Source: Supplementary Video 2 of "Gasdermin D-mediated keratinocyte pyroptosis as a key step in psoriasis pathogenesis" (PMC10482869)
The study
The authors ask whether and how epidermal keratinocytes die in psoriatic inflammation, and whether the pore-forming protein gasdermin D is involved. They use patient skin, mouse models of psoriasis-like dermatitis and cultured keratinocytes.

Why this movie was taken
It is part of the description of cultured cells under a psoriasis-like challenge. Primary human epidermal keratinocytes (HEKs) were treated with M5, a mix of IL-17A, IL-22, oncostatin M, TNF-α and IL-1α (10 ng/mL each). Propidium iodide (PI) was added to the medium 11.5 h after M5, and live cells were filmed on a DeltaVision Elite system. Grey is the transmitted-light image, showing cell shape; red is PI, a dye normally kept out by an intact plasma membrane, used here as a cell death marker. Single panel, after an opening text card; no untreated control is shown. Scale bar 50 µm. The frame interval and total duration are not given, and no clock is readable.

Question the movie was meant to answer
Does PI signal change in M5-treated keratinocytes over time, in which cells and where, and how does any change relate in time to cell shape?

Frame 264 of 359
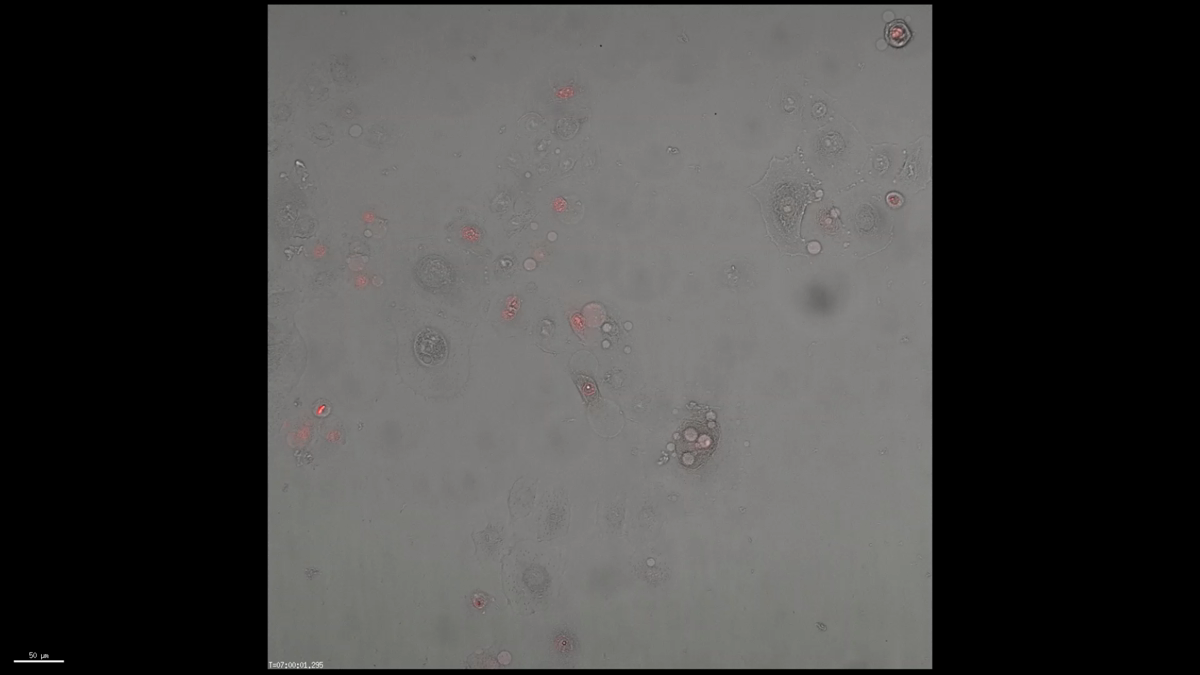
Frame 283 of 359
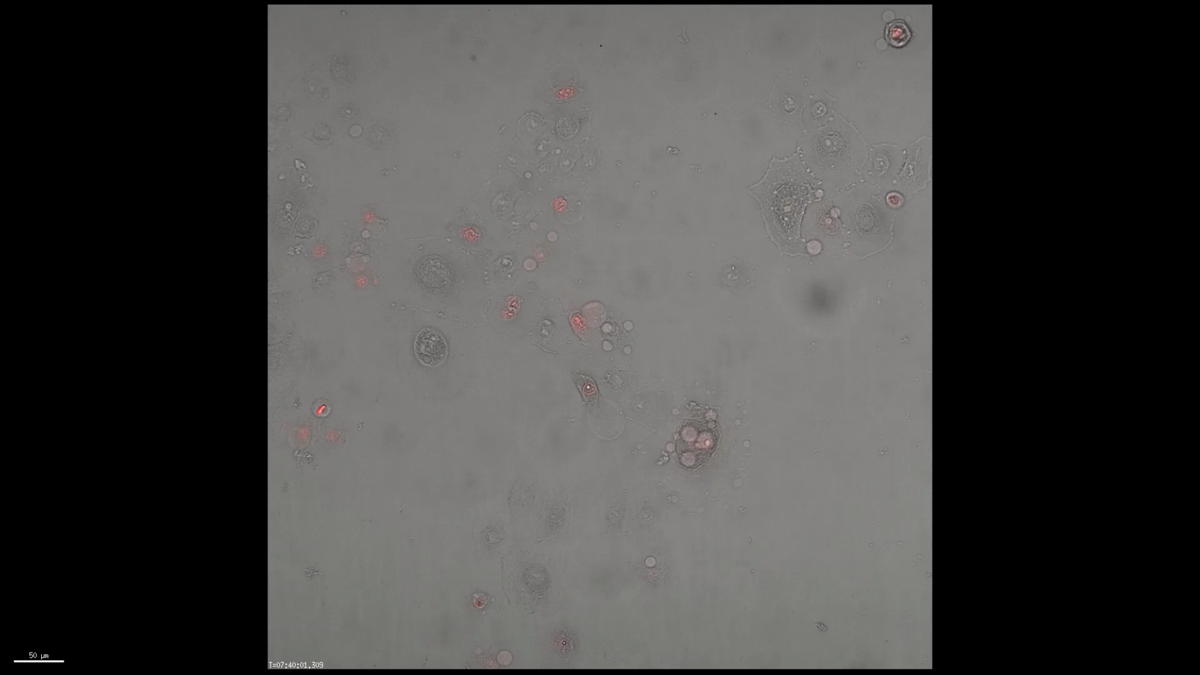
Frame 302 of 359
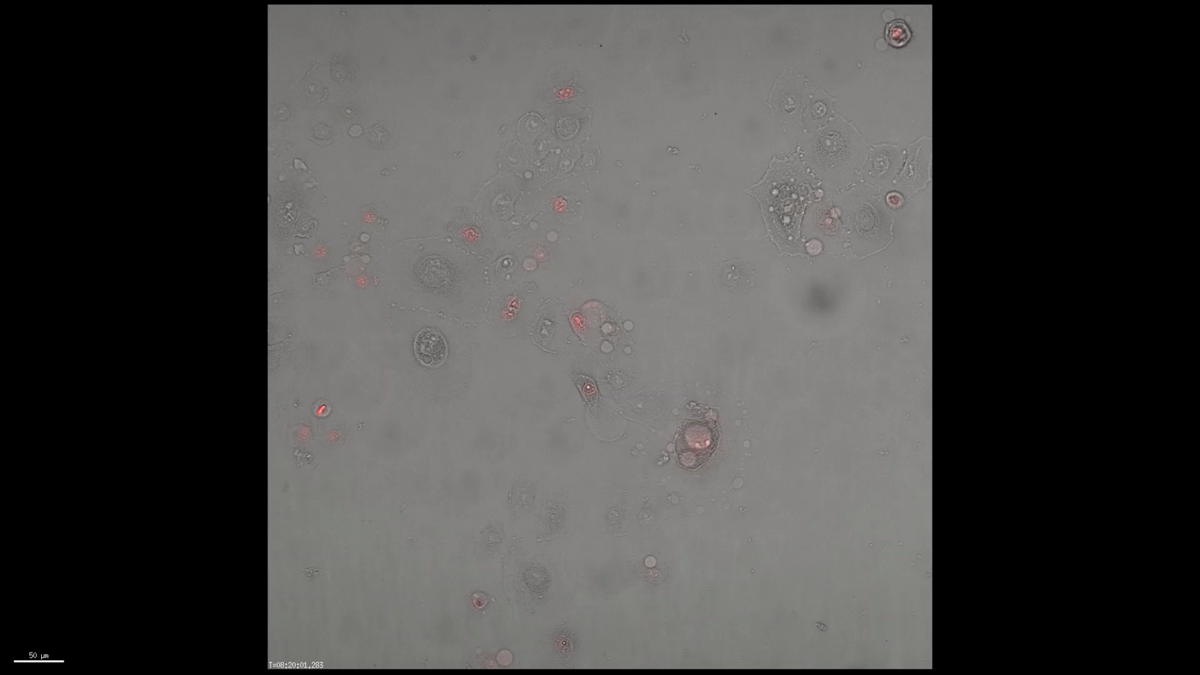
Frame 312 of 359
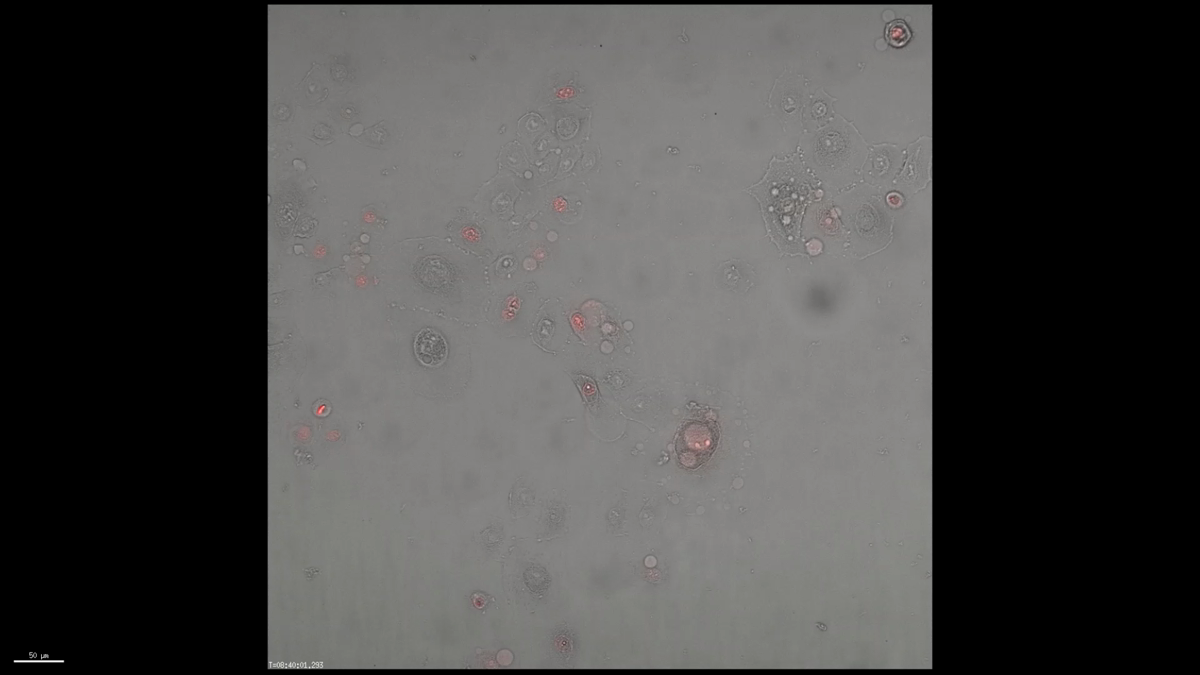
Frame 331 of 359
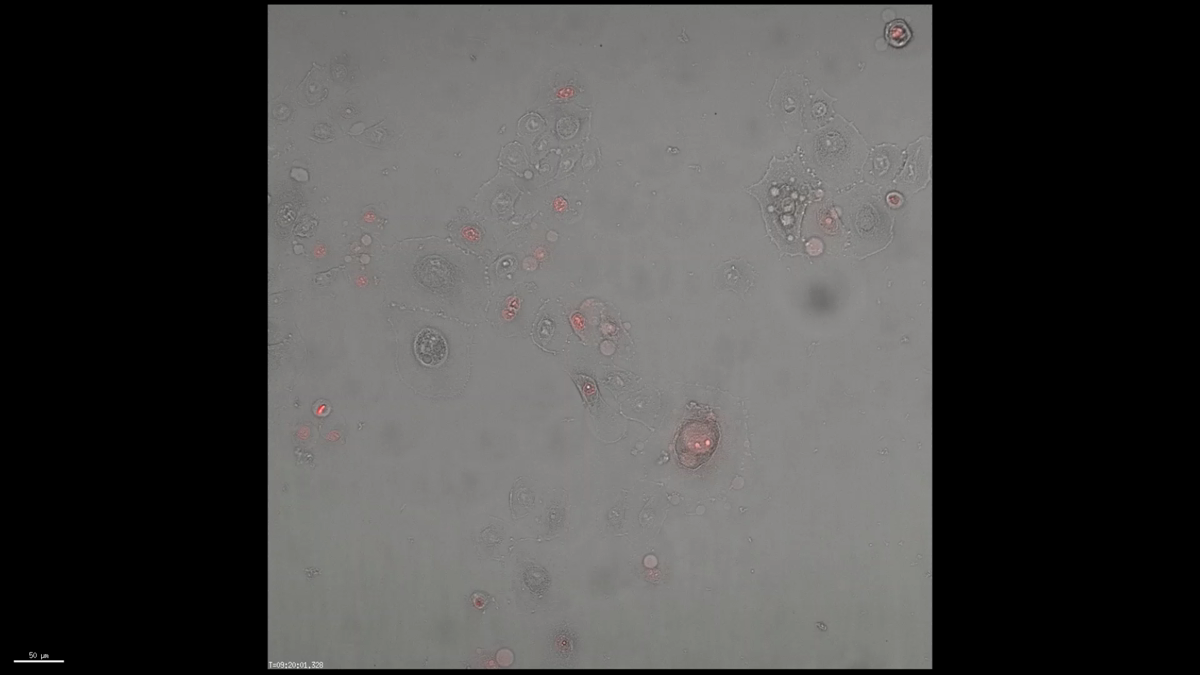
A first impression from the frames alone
Vesicles fill a spread cell that takes up almost no PI and remain visible near the cell base. Seen: many smooth round vesicles appear around the nucleus from about frame 283 and enlarge. Perinuclear PI stays barely detectable and the spiky margin stays attached. At frame 351 focus drops toward the cell bases: many balloons on other cells fade, but several of these vesicles are still well outlined. Inference: at least some may be internal vacuoles (swollen endosomes, ER or macropinosomes) rather than surface blebs. This would be a different response from the ballooning, PI-positive cells, such as vacuolisation, a repaired or sublytic pore state, or an ion leak without much dye entry. A tall surface bleb could also stay visible out of focus, so the location is not proven.

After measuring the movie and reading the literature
Bubbles on a keratinocyte that stains late
One skin cell exposed to psoriasis-like inflammatory signals grows a cluster of bubbles around its nucleus that look more like bulges of the cell surface than internal compartments, while the dye marking a leaky membrane enters it only weakly and late.

Two limits come first. Nothing in the movie can place the vesicles inside or outside the membrane directly, and it ends before this cell's fate is known. The finding concerns one cell.

A broad, flat keratinocyte at the right acquires smooth round vesicles over and around its nucleus. The clock is legible: about 20 minutes between points for 10 hours, which Fig. 2B places at roughly 12-22 h of M5. All 7 of 7 vesicles measured emerge near 7:40 (frame 283) and enlarge to the end, while the spiky margin stays attached.

The dye finding is nearly right. Nuclear red is at most 3.6 until 9:40 and 5.7 at 10:00, against about 22 in a neighbour and a central cell. The plateau is unreliable because compression smears colour from the neighbour and the whole frame changes at the step. A focal red spot at the last point suggests that staining was beginning.

The inference of internal vacuoles is not supported. Persistence of outlines is uninformative, because a bleb outside the neighbour's edge persists as well. Contrast gives a moderate argument. One other cell contains a vacuole-like body from the first image: bright when cell edges are dark, grey to dark when they are bright. The 7 target vesicles are strongly bright when edges are bright. Against this, the control is one body with a small, placement-sensitive dark value, and small spots apparently inside the same cell are bright at the same times as the target vesicles. Dense internal bodies are therefore not excluded. Dimming at 10:00 is not specific: 102 of 104 automatically found spots, many of them not blebs, dimmed.

One central cell gives a likely preview: small vesicles at 6:00, some outside its outline, enlarge, two fuse, and a PI-filled balloon results. The other M5 movie shows similar clusters becoming balloons, and Fig. S1 presents almost the same appearance as typical pyroptosis morphology.

Timing is what remains. At 140 minutes after vesicle onset the central nucleus reads 16.3 and the target 5.7; two blebs elsewhere, host cells unassigned, stay unstained for about four hours. The paper says PI enters immediately and together with bubbles, so these cases qualify its text. In macrophages, ions enter before PI by minutes, and reversible gasdermin pores are described. Slow permeabilisation explains the target without a repair state; gasdermin dependence and repair are untested. I rate this an ordinary bleb cluster with a modest timing difference.

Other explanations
A. Internal bodies. Watery vacuoles (swollen endosomes, ER, macropinosomes): for, perinuclear clustering, persistent outline, low PI; against, opposite contrast to the one vacuole-like control; persistence at 10:00 is shared by the neighbour's external bleb. About 0.15. Dense internal bodies (droplets, granules) would be bright like these and are not excluded by the sign test; fast growth to several px makes them less likely. About 0.1. Mixed populations possible.
B. Lasting sublytic, repaired or ion-leak state. For: low PI for 2 h 20 min of blebbing in 1 cell; 2 blebs at (528,175) and (557,151), host cells not assigned, carry no red at 10:00 (0.1, 0.0) about 4 h after appearing (the second briefly read 2.3, probably spill). Against: target nuclear PI rises at the last frame; 7 of 7 vesicles enlarge and none was seen to shrink; the movie ends; a delay between ion and dye entry suffices. About 0.15; compatible with surface blebs.
C. Artefact of refocus or compression: for the vesicles about 0.02 (onset spans several points); for the PI plateau from 6:20 about 0.5.
D. Blebs of the PI-positive neighbour overlying the target: possible for the tip bleb at (820,193), earlier and reddish; unlikely for 7 near-simultaneous vesicles (about 0.03).

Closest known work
Nearest: PMC10482869 (source, opened): same treatment and bubbles, Fig. S1 nearly the same look; differs in claiming simultaneous PI and not describing this cell.
Nearest outside the paper: PMC6294780 (de Vasconcelos 2018, passages opened): single-cell macrophage pyroptosis; calcium entry precedes PI by 6-15 min, swelling precedes lysis, balloon-like protrusions accompany dye entry. Same: ions before dye. Differs: macrophages, minutes not hours, balloons not hours ahead of dye.
PMC12501301 (passages opened): reversible gasdermin permeability in THP-1 after nigericin wash-out; no keratinocyte bleb imaging in the passages read.
Abstracts only: PMC8748731 (dynamic gasdermin pores), PMC8293990 (astrocyte swelling and blebbing), PMC9592600 (ESCRT-III repair).
Left as new: one M5 keratinocyte bubbling for about 2 h with little PI, and two unstained bubbles. This is a timing variant, not a new phenomenon.

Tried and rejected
Outline persistence at 10:00 as evidence of basal or internal position: rejected, the neighbour's external bleb persists too. Automated census of new bright spots: first run printed nothing; the rerun found 104, but the overlay shows nucleoli, margins and cell junctions among them, so it gives no usable bleb count and no fraction of PI-negative blebs. Fixed-position vacuole measurement was repeated with tracked centres; the sign change weakened but remained in the images. Edge-based radii for large or overlapping balloons were unstable. Mean red over the whole target is contaminated by the neighbour. The 6:20 red step was not taken as PI onset. Misplaced first-pass regions were seen in a check and corrected.

